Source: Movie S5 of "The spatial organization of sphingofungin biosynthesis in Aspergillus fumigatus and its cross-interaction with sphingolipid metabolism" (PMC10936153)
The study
The authors tag enzymes that make sphingofungins (toxins that inhibit serine palmitoyl transferase, the first enzyme of sphingolipid synthesis) with fluorescent proteins, and ask where in the hypha each one sits relative to the sphingolipid machinery.

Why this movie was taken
It belongs to the live 4D (3D plus time) analysis of a strain expressing SphH-GFP and LcbA-DsRed. SphH is a P450 monooxygenase of the sphingofungin pathway; LcbA is a serine palmitoyl transferase subunit, used here to label the endoplasmic reticulum (ER) and ER-derived vesicles. Spinning-disc confocal images were turned into 3D surfaces: red is LcbA, green is SphH masked over the red objects. These are computed objects, not raw fluorescence; the hyphal outline is not drawn. Single panel. Scale bar 2 µm. The small printed clock appears to run from 0:00:01 to about 0:02:51; whether this is true elapsed time is unsure, and the frame interval is not stated.

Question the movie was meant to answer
How are the SphH and LcbA objects arranged relative to each other, and does this change over time?

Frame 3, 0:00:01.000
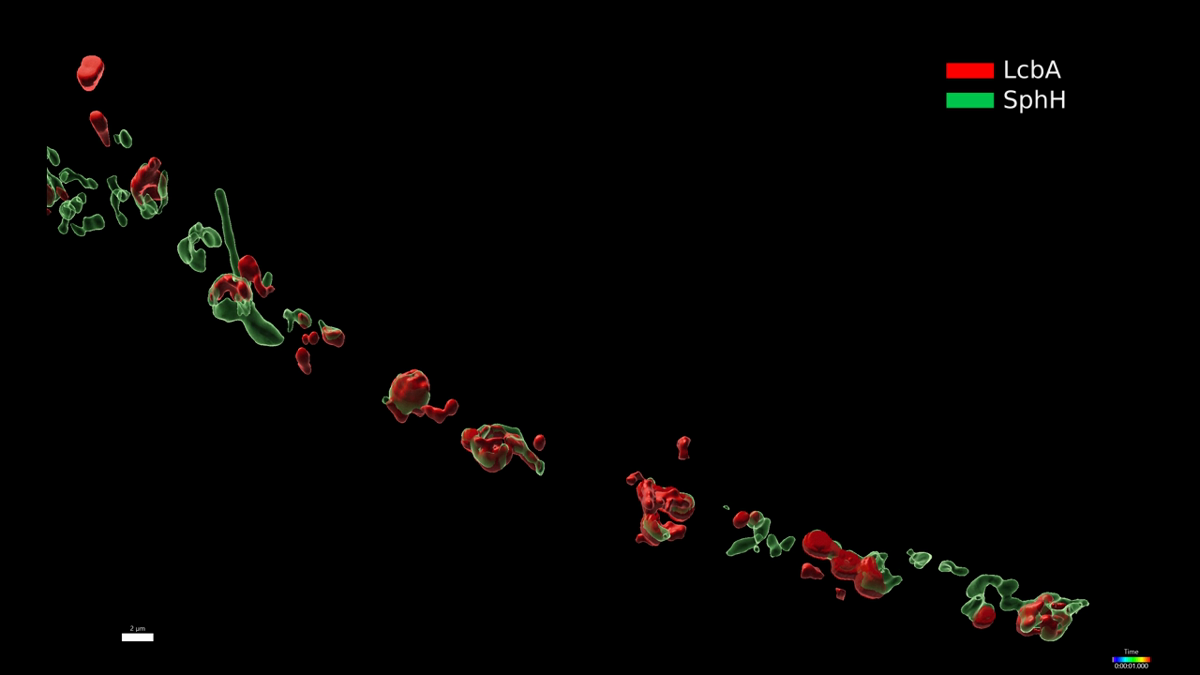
The hypha carries out two linked chemistries on its endomembranes. In the ER, serine palmitoyl transferase, of which LcbA is a subunit, joins serine to palmitoyl-CoA to begin sphingolipid synthesis. The fungus also makes sphingofungins, which inhibit that same enzyme, so where it places the pathway's P450, SphH, bears on how toxin production sits beside its target. Fungal P450s are typically anchored in the ER membrane by an N-terminal helix, so shared membranes would be expected. The movie tests whether SphH and LcbA share compartments and whether that arrangement holds over time.

At the start, the two proteins overlap only in part. LcbA occupies compact bodies and curved, hollow clusters roughly 2–4 µm across, spaced along the hypha; some are probably ER around nuclei, though no nuclear marker confirms this. SphH wraps or caps many of these clusters, but it also extends beyond them as tubules and loops, including one process about 5 µm long, while a few small LcbA bodies carry no visible SphH. This suggests neighbouring or connected ER domains enriched for different enzymes, with some separate vesicles. Because surfaces are thresholded, gaps need not mean the ER is broken, and contact between surfaces does not prove that the proteins bind.

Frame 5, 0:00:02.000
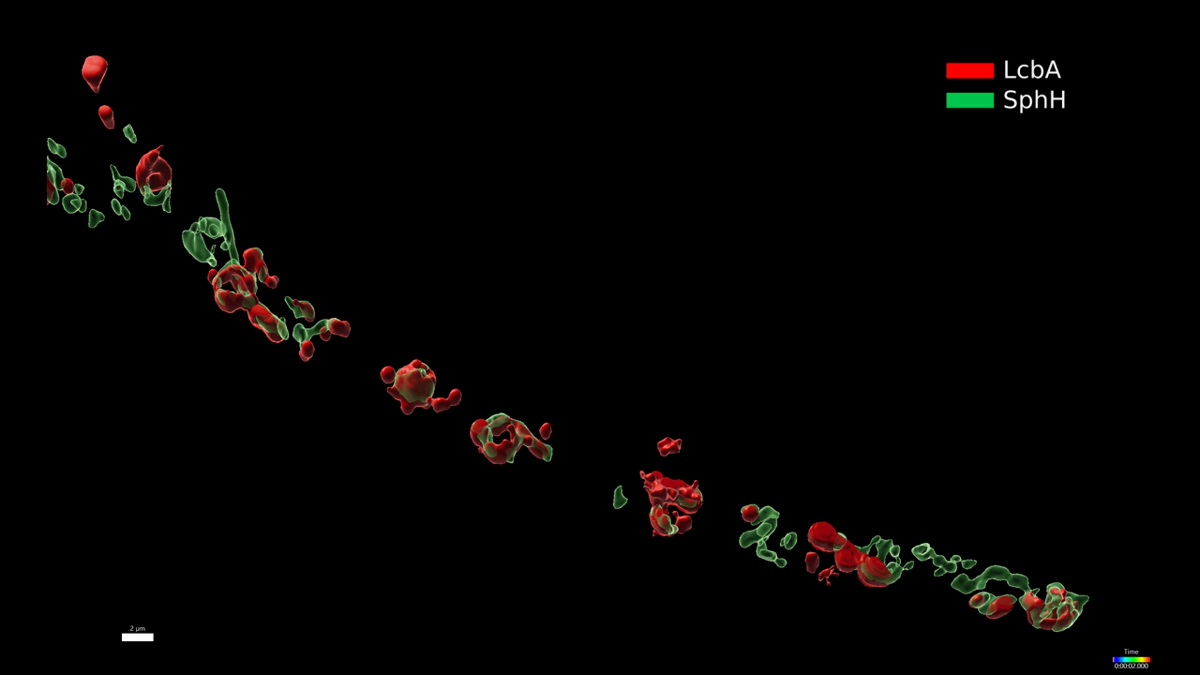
The endomembranes keep their overall layout while their finer parts remodel, as expected of ER anchored at a few sites but dynamic between them. The large LcbA clusters persist, shifted by half a micrometre or so at most, and SphH still caps or rings the same ones. The long SphH process also stays put.

Between clusters, the SphH-only tubules and loops change most: fragments beside the triple LcbA body regroup into branched chains, and the arch near the hypha's far end flattens and extends. This probably reflects tubule growth, sliding and reconnection along the cytoskeleton, though thin tubules crossing the surface threshold would look similar.

The clearest change in overlap is on the thick SphH extension below the cluster with the long process, which again carries LcbA along much of its length. LcbA was already there in the opening view and was missing for one view only, so signal crossing the threshold explains this better than LcbA spreading through the membrane. One printed second is one view; in a companion movie of the same tagged pair, views are about 61 s apart, so these seconds may stand for minutes.

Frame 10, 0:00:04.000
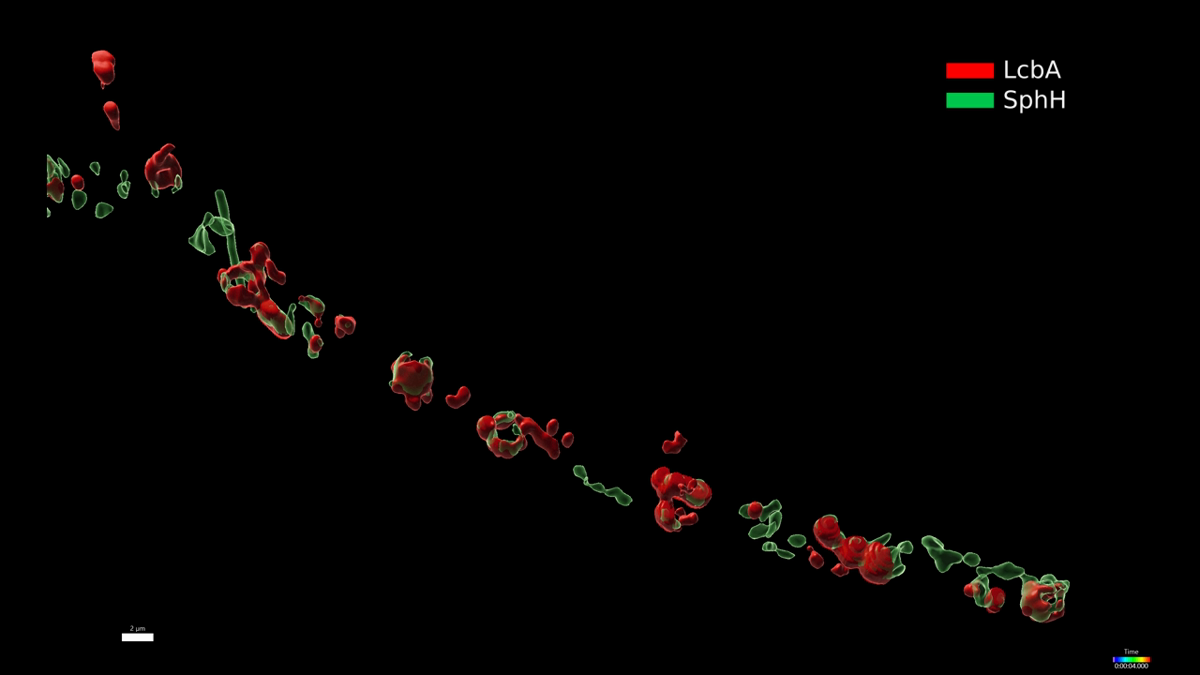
The hypha's larger ER-like clusters keep their places while the membranes linking them lose and gain connections, so the two enzymes' overlap changes mainly at the edges. Beside the cluster with the long process, an SphH bridge between two small LcbA bodies breaks up, leaving them apart, one with SphH and the other with almost none. SphH also shrinks stepwise in the loop beside that process and in the cap under the neighbouring hollow cluster. By contrast, a beaded SphH chain about 4 µm long appears between the ring-shaped cluster and the next LcbA cluster, where only one small piece had been.

Tubule breakage, retraction and sliding could explain this, but so could thin membrane crossing the threshold; the chain's abrupt appearance makes that especially plausible. LcbA remains along the thick SphH extension, as it was in the opening view, so its single-view absence was probably flicker. The long process keeps exactly its line while the clusters around it drift slightly. Membrane held at the cortex could do that, but so could a fixed imaging artefact.

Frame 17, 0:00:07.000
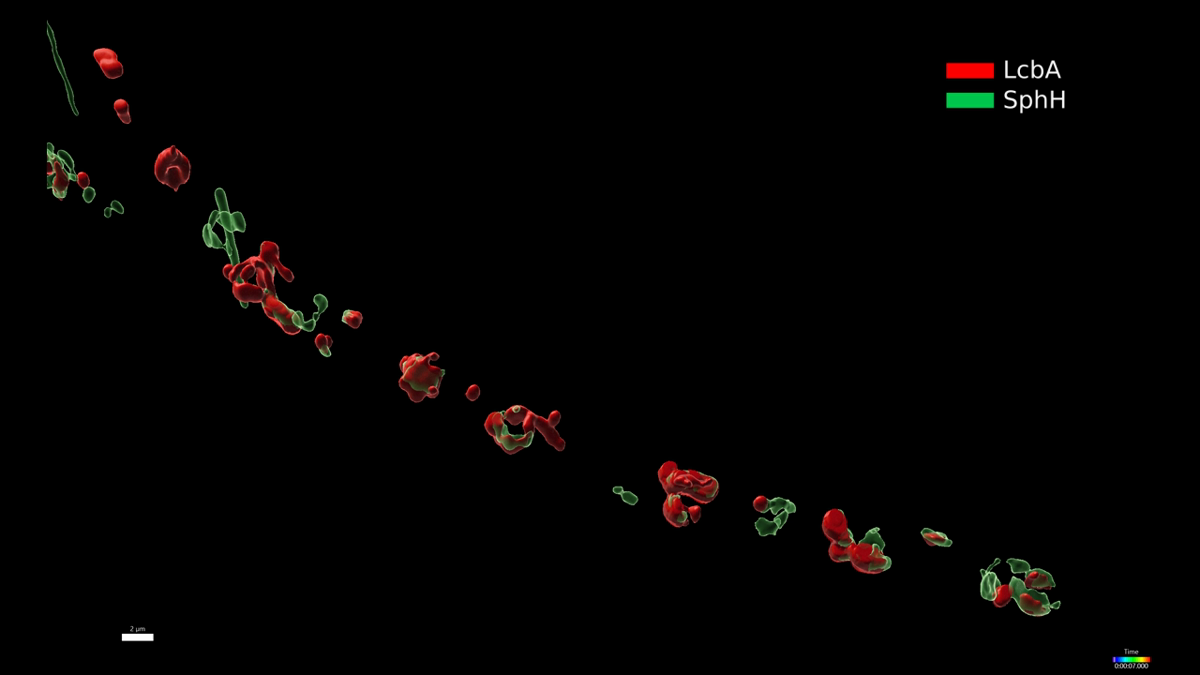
The far-end membranes come apart while the rest of the hypha's ER-like clusters hold position, with only slight drift. The SphH arch joining this end to the triple LcbA body goes first and abruptly, leaving one isolated SphH patch. That patch then acquires an LcbA core and keeps it. The terminal cluster, a closed LcbA shell wrapped by SphH, opens and splits into SphH sheets holding two smaller LcbA patches. Real remodelling or rotation of a sheet-like ER domain could do this, as could falling LcbA signal there.

Overlap also changes in the other direction: the small LcbA body that had almost no SphH gains and keeps an SphH cap, perhaps by contact with a nearby tubule, whereas the hollow cluster beyond the long process ends without visible SphH. The beaded chain shrank to a small remnant almost at once, strengthening the threshold explanation. A roughly 6 µm SphH strand at the opposite end is new, but too brief to interpret.

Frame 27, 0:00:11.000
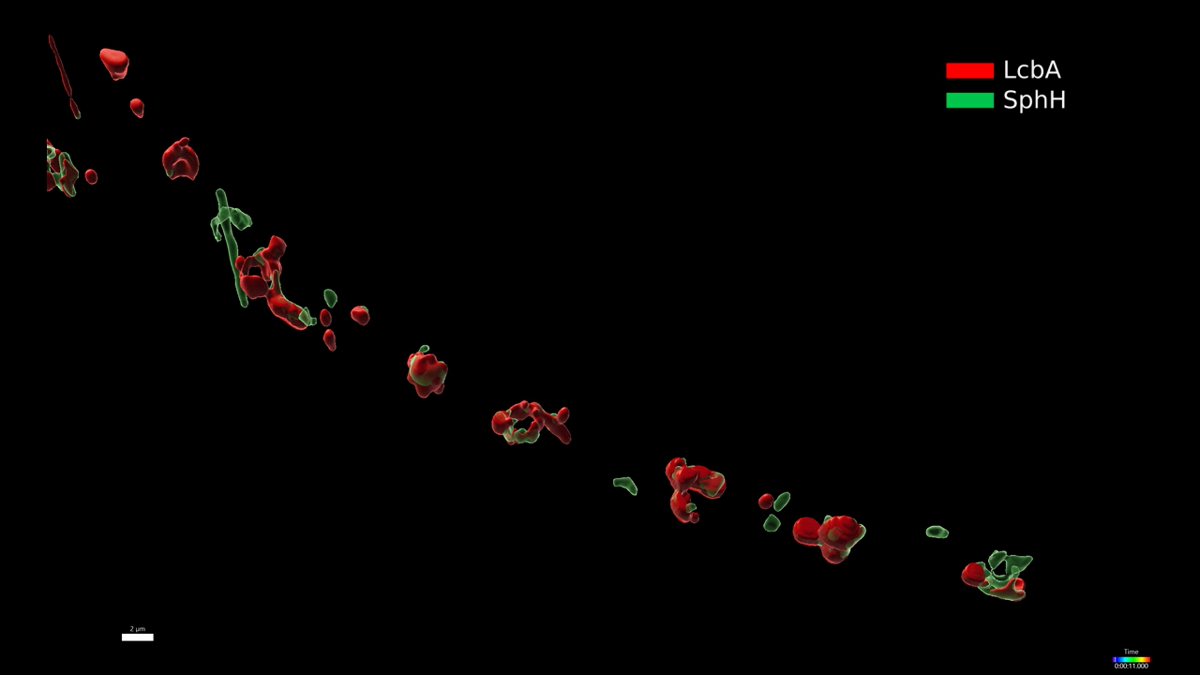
The hypha's far-end membranes now compact, and this stepwise motion looks more like real remodelling than threshold flicker. The upper lobe of the triple LcbA body swings down beside its neighbours over several views, its centre shifting nearly 2 µm, while the projecting SphH sheet shrinks to a rim. In the terminal cluster, the SphH sheets gather into a smaller ring, and one LcbA lobe enlarges on the side facing the triple body. Cytoskeletal pulling or rotation of connected ER could explain both.

Smaller associations are short-lived: neither the isolated SphH patch's LcbA core nor the small LcbA body's SphH cap lasts. The LcbA body between the hollow clusters also disappears.

At the opposite end, the SphH strand becomes an LcbA strand of the same shape on the same line between one view and the next. Wholesale protein exchange is unlikely to preserve the outline so exactly; both signals probably lie near threshold there, or the strand is an artefact recorded in both channels. The long SphH process persists, still largely free of LcbA, as the cluster slides past it.

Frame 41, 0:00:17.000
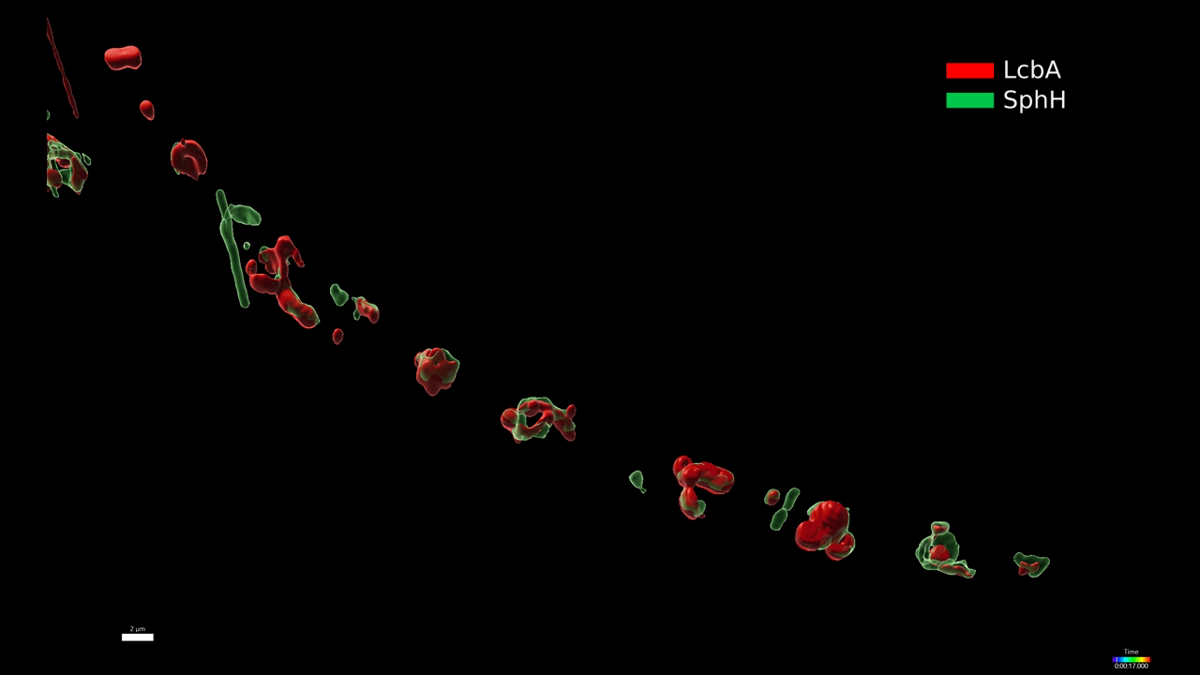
The terminal ER-like cluster stretches, divides and partly joins a neighbour, so its compaction in my last note was temporary. Its SphH sheets spread and it flattens into an elongated strip with LcbA along its length. The strip then separates into two pieces, both carrying LcbA. The larger shifts about 3 µm toward the triple LcbA body, connects through an SphH arc with the formerly isolated SphH patch, and rounds into an SphH cup around an LcbA core. This ordered sequence fits membrane pulled along the cytoskeleton, then breaking and reconnecting, perhaps by fusion, though links below threshold may remain. The triple body's lobes also draw together.

Most other clusters drift roughly 0.6 µm toward these two, whereas the long SphH process does not move at all and its LcbA neighbour edges away. A membrane tubule sharing the cytoplasm should drift too, even if anchored to a moving hypha, so its perfect stillness points more to a fixed imaging artefact than to cortical anchoring. The opposite-end strand briefly reads as SphH before returning to LcbA on the same line, which fits the same explanation or signal near threshold.

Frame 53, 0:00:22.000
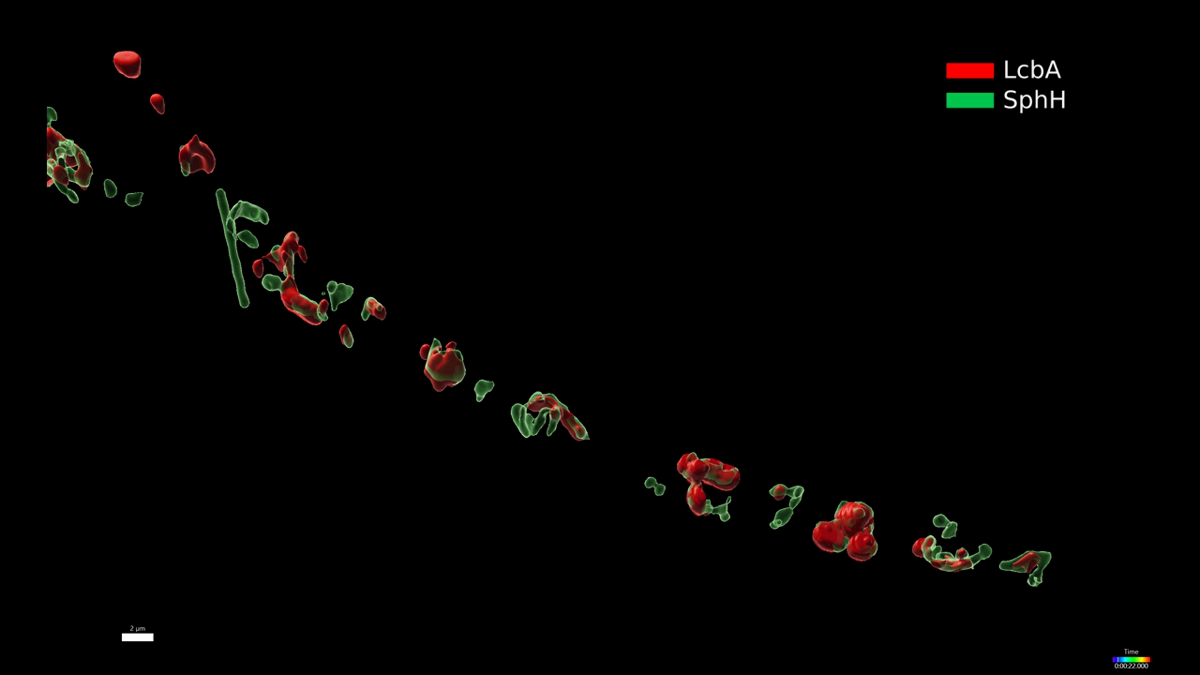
The far-end ER-like membranes reopen, reversing the cup formation in my last note. The SphH cup unwraps over several views: its upper arc detaches and breaks into small loops, while its base becomes a curved strip carrying LcbA along much of its length. The fusion I suggested there was therefore short-lived or never complete. The triple LcbA body meanwhile advances about 1.3 µm toward this cluster, against roughly 0.5 µm for most others, consistent with local pulling along the cytoskeleton.

One lobe of the triple body reads as SphH alone for one view, then as LcbA again. SphH was probably there throughout, hidden beneath the LcbA surface, so overlap may be greater than it looks.

The ring-shaped cluster opens into an arch, and its lobe facing away from the compact cluster ends as SphH without visible LcbA, though this is recent. Across the hypha, SphH surfaces cover nearly half as much area again while LcbA surfaces shrink by about a tenth, so the visible balance moves toward SphH. The SphH loop beside the long process now lies clear on its other side, having drifted past it with the clusters; the process itself has not moved.

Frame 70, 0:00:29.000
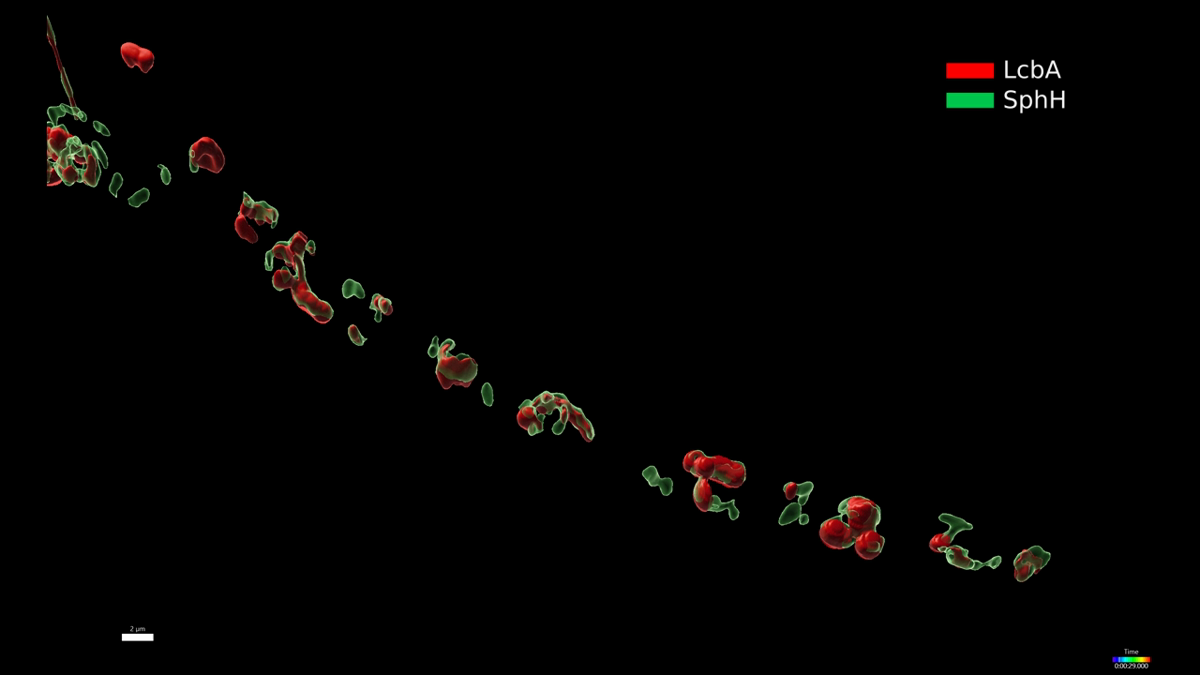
The long SphH process disappears whole between consecutive views, without shortening or breaking up first. It had kept one straight line in every view while the clusters drifted past it. A membrane tubule would usually retract, fragment or move with its neighbours, so this was most likely a fixed imaging artefact, not a stable SphH-rich domain.

The SphH loop beside it behaves differently. It moves with the neighbouring clusters, acquires an LcbA core two views before the process vanishes, keeps it, and shows a larger LcbA lobe in the last view. This fits ER containing both enzymes, with LcbA spreading in from connected membrane or rising above threshold.

At the far end, the ER-like strip loses most of its visible LcbA, leaving one compact LcbA body beside a bent SphH arch and base, so the enzymes partly separate again. The arch cluster's SphH-only lobe regains LcbA intermittently, so that loss was not lasting. Near the opposite end, the larger isolated LcbA body elongates toward its small neighbour, then becomes two-lobed as the neighbour disappears; fusion is possible but unproven. The triple body holds together.

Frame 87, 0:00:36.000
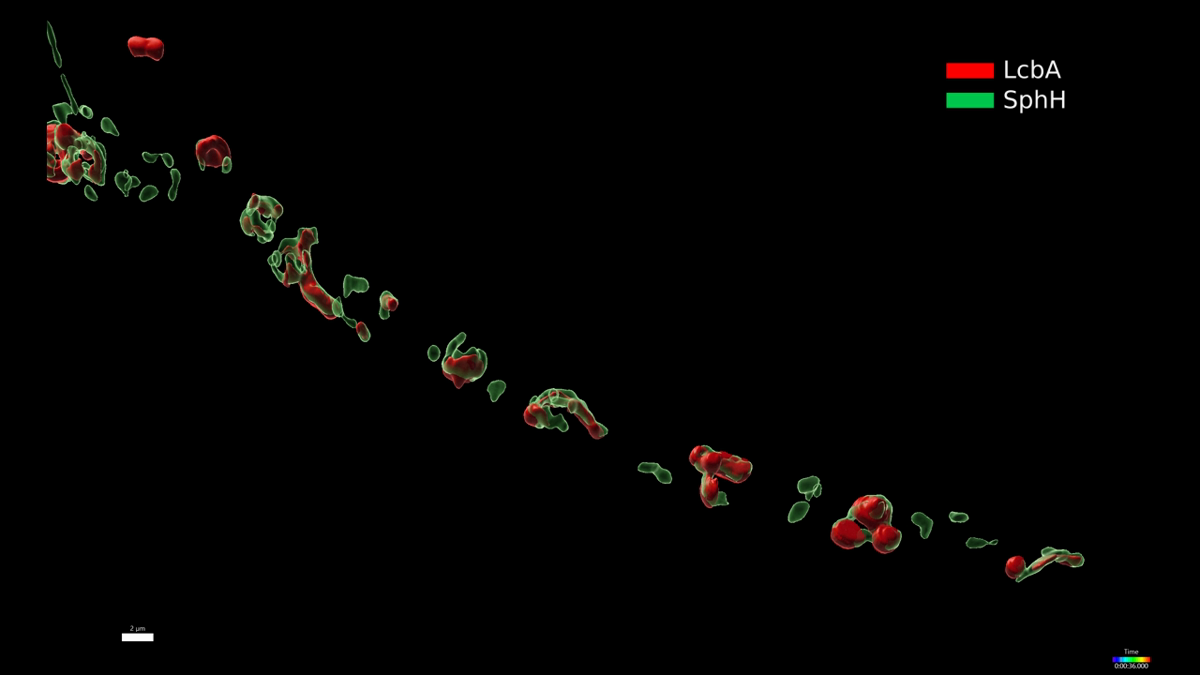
The far-end ER-like membranes that divided earlier now come back together. Within about four views, the strip's LcbA body appears to jump roughly 5 µm toward the terminal cluster, while the triple body advances only about 1 µm and most others half that. The SphH arch breaks up, leaving small SphH pieces behind. Local pulling along the cytoskeleton could do this, but if views are about a minute apart, as in the companion movie, the movement need not be a fast motor run. Two LcbA bodies are briefly present midway, so the body's identity is also uncertain.

The joined cluster then sorts into a rounded LcbA body almost free of SphH beside an elongated SphH strip with LcbA along it. Contact therefore does not mix the two enzymes evenly, suggesting distinct domains or merely touching membranes.

Overlap shifts elsewhere too. Mid-hypha SphH surfaces expand by about 40% while LcbA surfaces there shrink by about a quarter: the small cluster beside the elongated LcbA cluster becomes wrapped by a lasting SphH ring, covering a formerly bare LcbA lobe. The SphH pieces before the triple body lose their small LcbA core.

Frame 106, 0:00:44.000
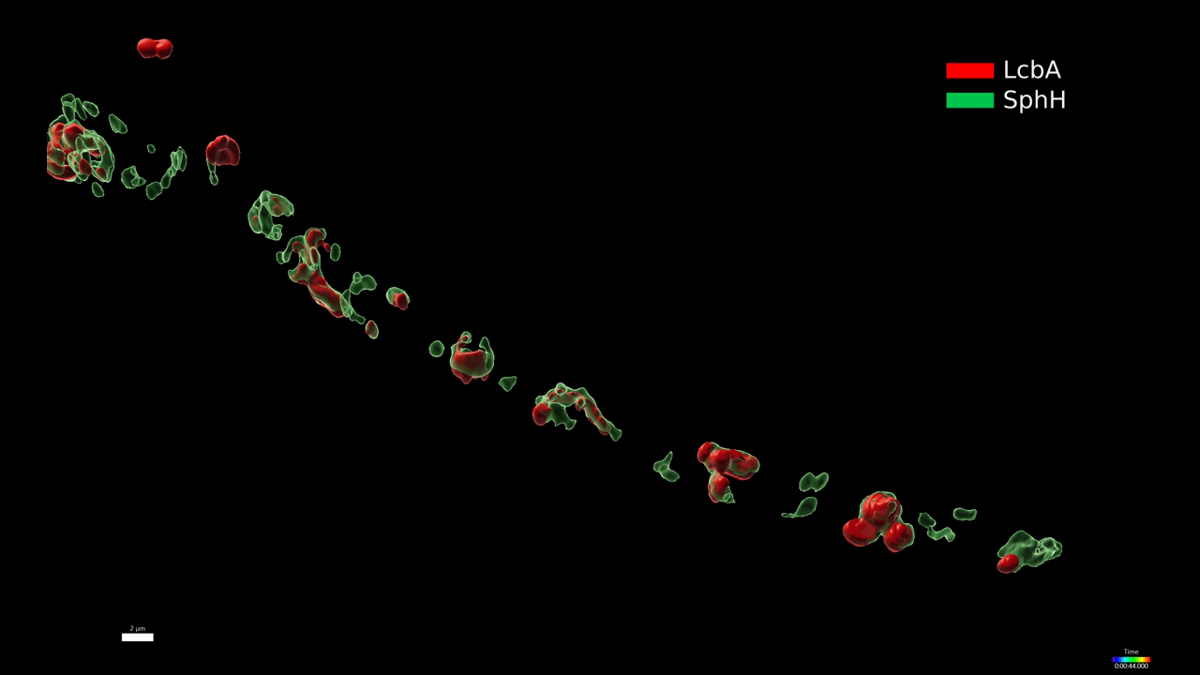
The terminal ER-like cluster broadens from a strand into a sheet and separates its enzymes further. Its SphH strand carries a line of LcbA for most of the interval, then loses it in the last two views as it widens from about 1 to 2 µm. The rounded LcbA body beside it stays compact and almost free of SphH, strengthening the case for distinct domains or merely touching membranes. A tubule-to-sheet conversion is possible, but so is a flat sheet turning face-on; LcbA may have thinned below threshold or become hidden.

This body also shifts about 0.5 µm toward the triple body while most clusters drift a similar distance the opposite way, so whole-field drift alone cannot explain its motion.

The triple body and its compact neighbour keep their LcbA lobes, while SphH pieces between them repeatedly regroup, one briefly reaching the triple body. The opposite-end SphH strands vanish abruptly, again fitting signal near threshold.

